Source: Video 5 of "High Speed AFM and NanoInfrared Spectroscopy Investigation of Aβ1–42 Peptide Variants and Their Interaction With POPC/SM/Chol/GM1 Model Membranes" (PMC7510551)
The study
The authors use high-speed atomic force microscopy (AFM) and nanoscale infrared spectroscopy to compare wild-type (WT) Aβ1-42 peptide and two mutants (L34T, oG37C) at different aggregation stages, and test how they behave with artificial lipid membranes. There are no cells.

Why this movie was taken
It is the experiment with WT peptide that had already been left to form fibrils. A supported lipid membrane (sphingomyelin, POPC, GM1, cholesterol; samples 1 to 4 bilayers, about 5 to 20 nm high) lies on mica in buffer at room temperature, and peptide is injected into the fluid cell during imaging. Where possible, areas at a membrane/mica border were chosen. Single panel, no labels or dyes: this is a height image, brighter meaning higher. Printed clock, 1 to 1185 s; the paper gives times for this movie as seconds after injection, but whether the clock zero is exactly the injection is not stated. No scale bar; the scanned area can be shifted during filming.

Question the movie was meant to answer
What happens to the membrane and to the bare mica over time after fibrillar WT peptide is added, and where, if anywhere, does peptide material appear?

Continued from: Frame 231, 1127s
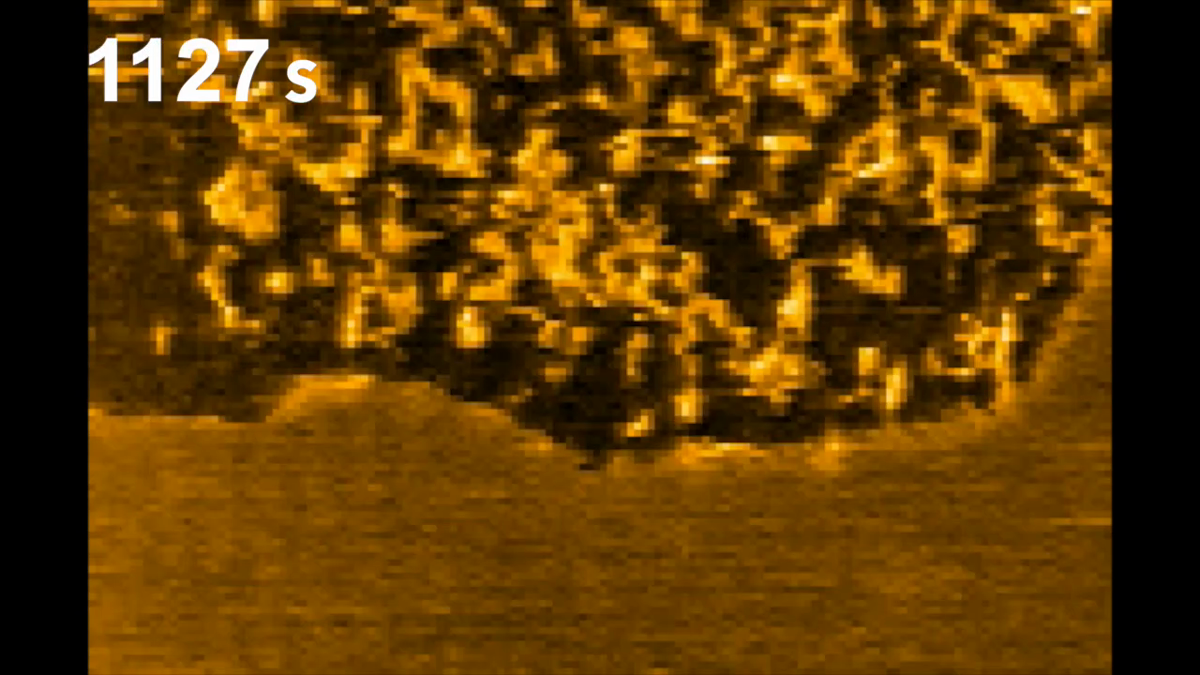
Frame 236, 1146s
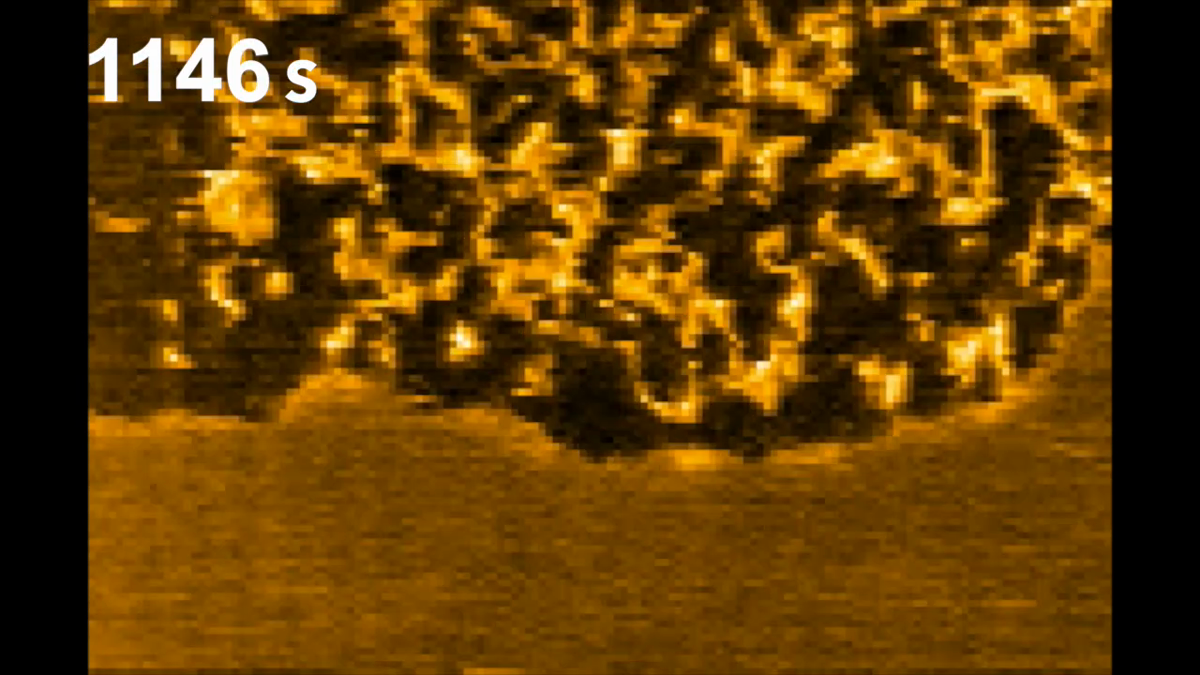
The lipid edge is now shifting both ways rather than simply spreading, but only at the dome. With the lower-left clump and the hook below it almost fixed, the filled shoulder has drawn back by about two scan lines, leaving a narrower crest. The bay floor moves no more than the ridges beside it, so it is holding. The filling reported at 1127 s was therefore partly reversible. Lipid at a weakly pinned rim may move on and off the mica, perhaps with tip pushing, although such small shifts are close to the image's resolution. The sheet beyond the rim remains continuous and bare.

On the mica, short strands near the front have linked up. Two separate pieces now form the base of a cup-shaped loop, and the thick bar beside them, newly hooked at its top, has joined the triangular patch below. The loop beside the dome, by contrast, has broken into stubs. Aβ fibrils rebinding end to end or swinging into contact would fit, as would mobile lipid–peptide material. Several thick pieces persist, and overall coverage is little changed.

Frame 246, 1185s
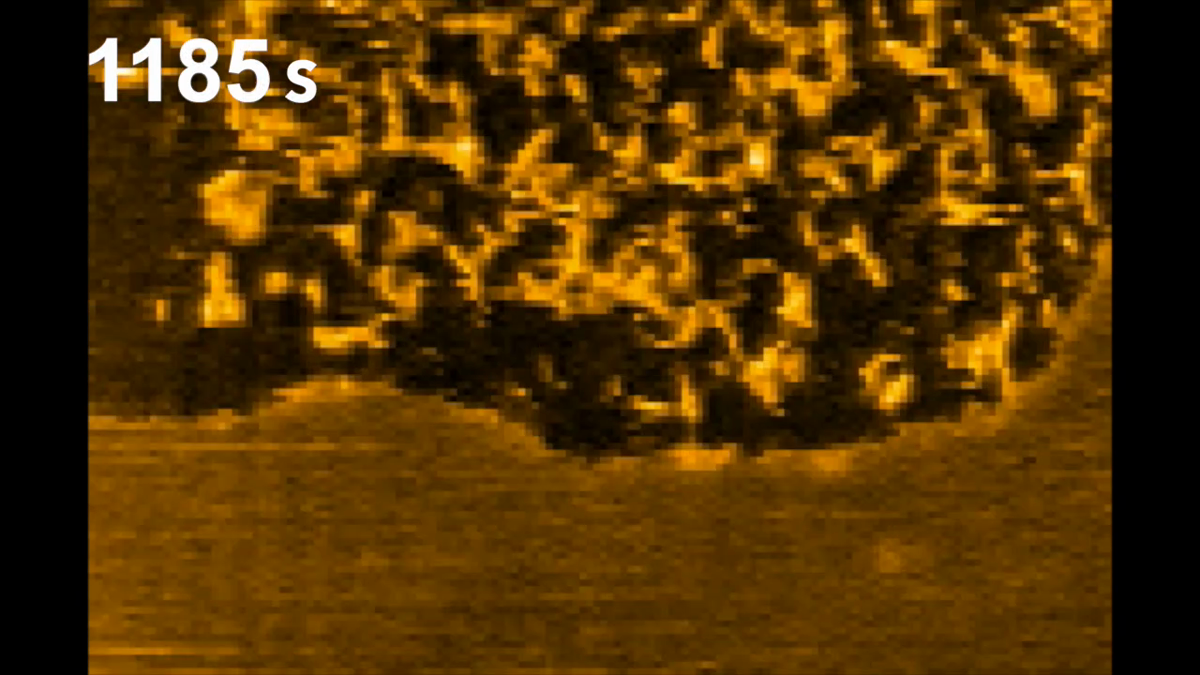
The mica beside the lipid front is losing loosely held material while anchored parts of the network remain. Between the dome and the bay, the compact spot becomes a short oblique rod at 1166 s and is gone by 1185 s. The cup-shaped loop falls to fragments, and neighbouring strands vanish, leaving a wider, nearly bare strip. Short Aβ fibrils detaching or swinging into the denser network behind would fit, perhaps swept by the tip. The lower-left clump and several thick pieces persist, while a patch near the right-hand front opens into a small ring.

The dome narrows to a peak by 1166 s, then broadens and smooths again, supporting a rim that fluctuates around a largely fixed front. A faint, low raised spot on the sheet holds its place from 1166 s, possibly a bound aggregate or a local bulge.

At the end, material still concentrates on mica, and the visible membrane remains continuous and undissolved.

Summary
The lipid sheet holds together, probably by tight sphingomyelin–cholesterol packing, while the bare mica beside it offers a charged surface that probably adsorbs peptide better. At 1 s the mica already carries short, branching ridges, plausibly Aβ protofibrils or short fibrils, over about a third of its area. By about 100 s lipid has filled the deepest bay of exposed mica, advancing by about a tenth of the image height, probably driven by adhesion and line tension. The front then holds to within a few scan lines, except that one shoulder of a low dome retreats and refills between 836 and 1185 s.

From 156 s, sparse deposits appear on the membrane, then slide, change shape or vanish. A beaded chain comes into view by 603 s only because the scan area moved, and it leaves by 719 s; one separate piece really does appear beside it by 641 s. No lasting accumulation is shown.

On the mica, the ridge pattern largely matches itself from one scan to the next, 19 s apart, but the match fades over about two minutes, both early and late. Thick anchors persist while thinner links open, join and disappear, and coverage shows no clear net growth. By 1185 s, loose strands near the front have gone, widening the bare strip. Tip pushing may have contributed to much of the motion.

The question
The movie answers partly. Raised material concentrates on mica, from 1 s through 1185 s, and is far sparser on lipid (214, 661 s). The membrane does not dissolve over about 20 minutes; the border frames at 1, 214, 816, 1088 and 1185 s show the same outline once the first bay has filled. By contrast, in Supplementary Video 2 of this study holes open and nearly the whole sheet vanishes within about two minutes. The sparse decoration fits work with lipid vesicles, where mature fibrils barely touch bilayers whereas oligomers and curved protofibrils carpet them (PMC8153238). One real depression, about six-tenths as deep as the step from membrane to mica, is seen from 700 to 777 s. It lies in membrane not scanned before, so the peptide cannot be shown to have made it.

Three things limit the answer: the mica is already covered at 1 s with no pre-injection frame, height cannot distinguish peptide from lipid, and the moving scan area prevents continuous monitoring of one region.

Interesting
First, the mica network exchanges thin links around lasting anchors: the lower-left clump persists from 971 to 1185 s, while the ring below it opens after 1010 s and is gone by 1049 s. This could mean multipoint attachment with reversible fibril contacts. I am confident of the rearrangement, less of its cause. Varying tip force, scan rate and salt would separate tip pushing from binding.

Second, a sparsely covered mica strip borders the lipid in every view of the front, early and late, even though lipid advanced over part of it at first. Close to the edge at most about a quarter of the mica is covered, usually far less, against about a third farther in. Lipid, perhaps an unresolved film or charged GM1, may hinder adsorption there, or the tip may sweep it clean. The strip is clear, the mechanism speculative. Membranes without GM1, and imaging after a pause in scanning, would test this.

Third, raised rim patches recur along the bay floor (214, 816, 1127 and 1185 s). Packing defects at the edge may capture peptide, or lipid may simply pile up. With a different membrane-active peptide, raised rims have been read as peptide–lipid material gathered at patch edges (PMC12735085). My confidence is low; nanoscale infrared spectra of the rim, or labelled peptide, could identify the material.

